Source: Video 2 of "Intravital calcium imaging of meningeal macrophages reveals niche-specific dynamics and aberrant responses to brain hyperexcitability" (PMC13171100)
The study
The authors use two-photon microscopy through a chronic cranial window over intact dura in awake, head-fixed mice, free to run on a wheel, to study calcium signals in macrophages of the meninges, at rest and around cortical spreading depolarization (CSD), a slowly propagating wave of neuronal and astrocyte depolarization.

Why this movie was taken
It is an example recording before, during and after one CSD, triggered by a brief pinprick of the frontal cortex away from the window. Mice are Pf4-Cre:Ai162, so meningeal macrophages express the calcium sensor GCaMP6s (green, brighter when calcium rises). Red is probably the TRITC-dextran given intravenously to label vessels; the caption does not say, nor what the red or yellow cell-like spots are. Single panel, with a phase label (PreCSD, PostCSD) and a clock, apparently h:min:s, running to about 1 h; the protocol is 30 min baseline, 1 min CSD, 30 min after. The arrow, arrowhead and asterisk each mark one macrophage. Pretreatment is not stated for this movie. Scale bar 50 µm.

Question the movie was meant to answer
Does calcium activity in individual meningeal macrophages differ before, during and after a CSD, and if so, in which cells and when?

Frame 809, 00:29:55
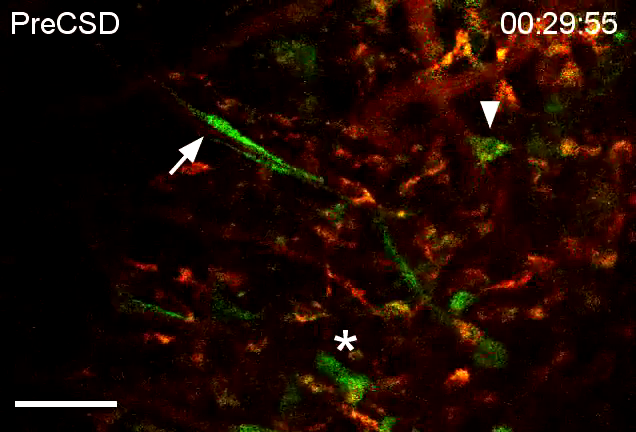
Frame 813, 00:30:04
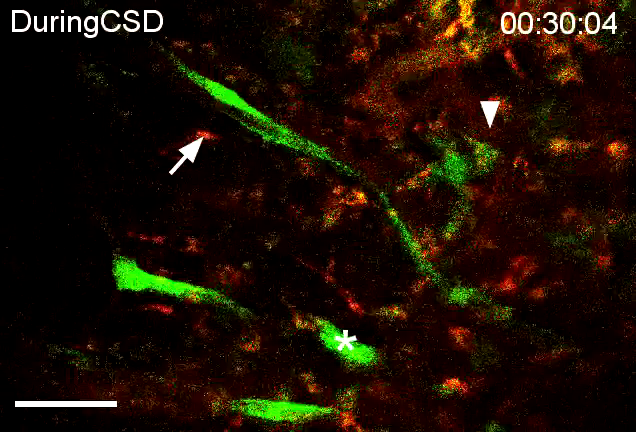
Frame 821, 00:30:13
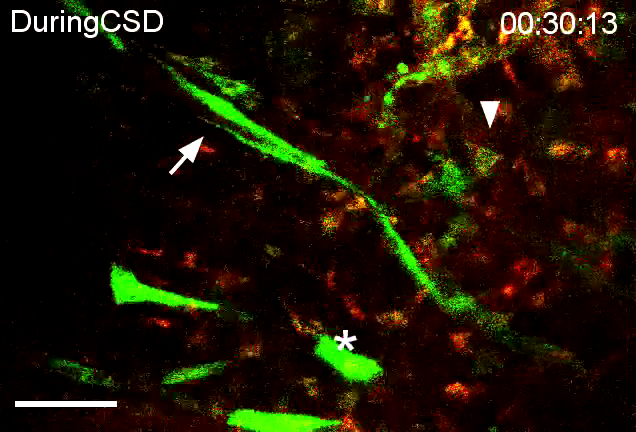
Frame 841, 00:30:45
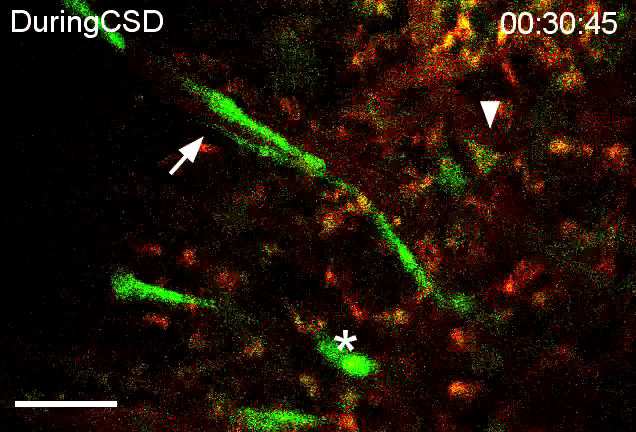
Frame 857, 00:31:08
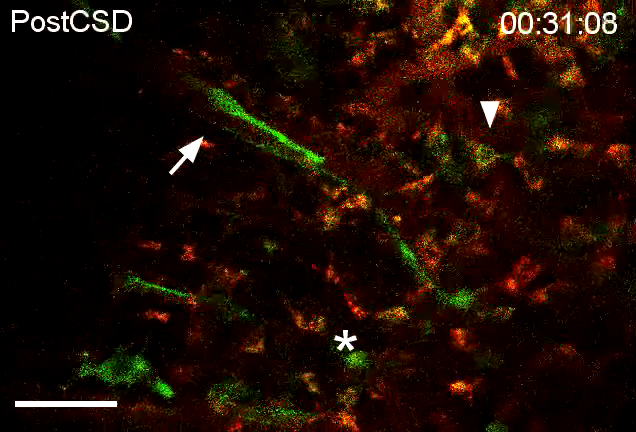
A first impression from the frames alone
A macrophage's calcium wave seems to start where a motile dextran-laden cell reaches it. Frames: near 17-24 min an L-shaped dextran-like cell lies clear of the double-signal body. By 27:37-28:51 it is a long thin strand whose tip reaches or nearly reaches that body's left side. GCaMP signal appears in the body's leftward extension at 28:05-28:09, fills the body by 28:24-28:37 and has largely gone by 28:51. The strand has retracted by about 38:28 and re-extends by 46:32. Knowledge: contact, ATP release and receptor engagement can all raise macrophage calcium. Inference: the wave starts on the contacted side, so it may be contact-triggered communication or the start of cargo transfer. The notes treat the calcium wave and the moving process as unrelated events. Caveats: this is one event, overlap in a single plane is not contact, and the body also fires at 43:06 and 43:47, when contact is not established.

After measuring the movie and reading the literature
Process-first calcium wave near a moving red cell
In one meningeal macrophage a calcium wave began in a side process about a minute after a red, dextran-like cell extended a thin strand toward it, but the wave began several micrometres from the strand and two of that cell's three calcium events came without visible contact, so contact triggering is not shown.

What could not be tested comes first: whether the cells touch (no depth), what the red cell is, and whether contacts precede waves more than chance. There is one clear approach to this cell.

The wave is real. A leftward process, dark through the dense baseline, lights first, with a patch at 28:00 and the whole process at 28:05. The body is then barely raised and peaks near 28:32. Green change in the field is nearly confined to this cell, drift is under one pixel and no kept frames repeat.

The approach is real too. The red strand stays short of the body until about frame 664. A dim link rises above reference from about 26:47 and becomes firm during and after the wave. It is noisy: in frame 736 it falls to background after bleed correction, and just before the wave the path measure equals its control. The best statement is that the strand nearly reaches the body about a minute before the wave.

The causal reading is not supported. In this one approach the first patch lies about 10 um beyond the meeting point and 6-9 um from the strand in-plane, although codec blocks blur the origin by up to 8 um. Two of the body's three events occur with the red cell about 9-10 um away. A firm link then persists for about 70 s with no further wave. The left neighbour brightens after, not before.

Off-centre onset is not rare here: 7 of 18 baseline events, this one included, begin at least 8 um from their peak centroid, three from one cell. Of the other six, two have no red nearby and four do. Video 1 shows one process-first firing without a visible strand. The authors report mostly propagating events with varied sources.

Some measurements favour the first reader. Link formation does precede the wave; a single event would land within 75 s in about 8% of cases, before selection (inference). Local red rise before onset gave p = 0.08 for this event, while 0 of 18 events passed 0.05 in that weak test. One later event has a marginal left-edge lead.

I favour an ordinary process-first wave coinciding with a passing phagocyte (about 70%). A separate dark cell or depth overlap is about 13%, a contact or soluble trigger about 9%. The nearest paper opened is the source itself, which covers the class of event but, in the passages and Figs 2, 4, 6 and 7 viewed, not this pairing. What is left as new is one untested coincidence.

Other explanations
1. Contact-triggered wave or short-range soluble cue: about 9%. For: the approach precedes the wave by about a minute, on the same side; local red rise p = 0.08. Against: in-plane offset of 6-9 um; n = 1; 0 repeats during about 70 s of firm link; 2 of 3 events without visible contact. A soluble cue would tolerate the offset, so it is less excluded than contact.

2. The left process is a separate, normally dark GCaMP cell, or lies at another depth: about 13%. For: it switches on and off abruptly while the body ramps, with a narrow neck at x ~370. Against: signal is continuous across the neck. Needs depth; not run.

3. A signal from the left double-signal cell at x ~320: about 4%. Against: it brightens clearly only at frames 751-757, after the process.

4. Motion, focus or bleed artefact: about 4%. Against; link measured after bleed correction (slope 0.15) and raised before the wave. The link's faintness is the weak point.

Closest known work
- PMC13171100 (source, opened): nearest. Same preparation and same class of event, a propagating intracellular wave with variable origin. Left as new: only the temporal pairing of one such wave with an approaching red cell, n = 1, cause untested.
- PMC4961461 (opened, passages): dermal perivascular macrophages take up i.v. TRITC-dextran and extend moving protrusions that touch circulating cells. Differs: skin, mostly sessile cells; no calcium match in the passages returned.
- PMC13206805 (opened, passages): zebrafish macrophage GCaMP transients after wounding. Differs: global signals every 15 s; the passages read contain no phagocyte-contact analysis.
- PMC10820749 (opened, no match for calcium): contact and cargo transfer from Muller glia to microglia in zebrafish retina.
- PMC5964238 (abstract only): calcium-signal-based study of T cell-macrophage conjugates in culture.
- PMC7402678 (abstract only): microglial process calcium, often concomitant with process extension, in awake mice.

Ten searches of titles and abstracts returned no paper pairing phagocyte contact with a macrophage calcium wave in vivo.

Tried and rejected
- Straight-line kymograph: after about frame 757 the link bends off the line and falsely falls to background, so a max-min path was added.
- Frames between kept ones: not available, only every third exists.
- Drift, z-motion, repeated frames: rejected (the repeat check failed for memory in a check and was rerun).
- My earlier count of two body events was too low: a larger body region gives three. The first reader's 43:06 event is therefore supported (frame 1324).
- Pre-onset red-rise test against shuffled times: 0 of 18 at p < 0.05; too weak to exclude an effect.
- The repeating upper-right cell as a red-free control: dropped, since 27-37% of nearby pixels are red.

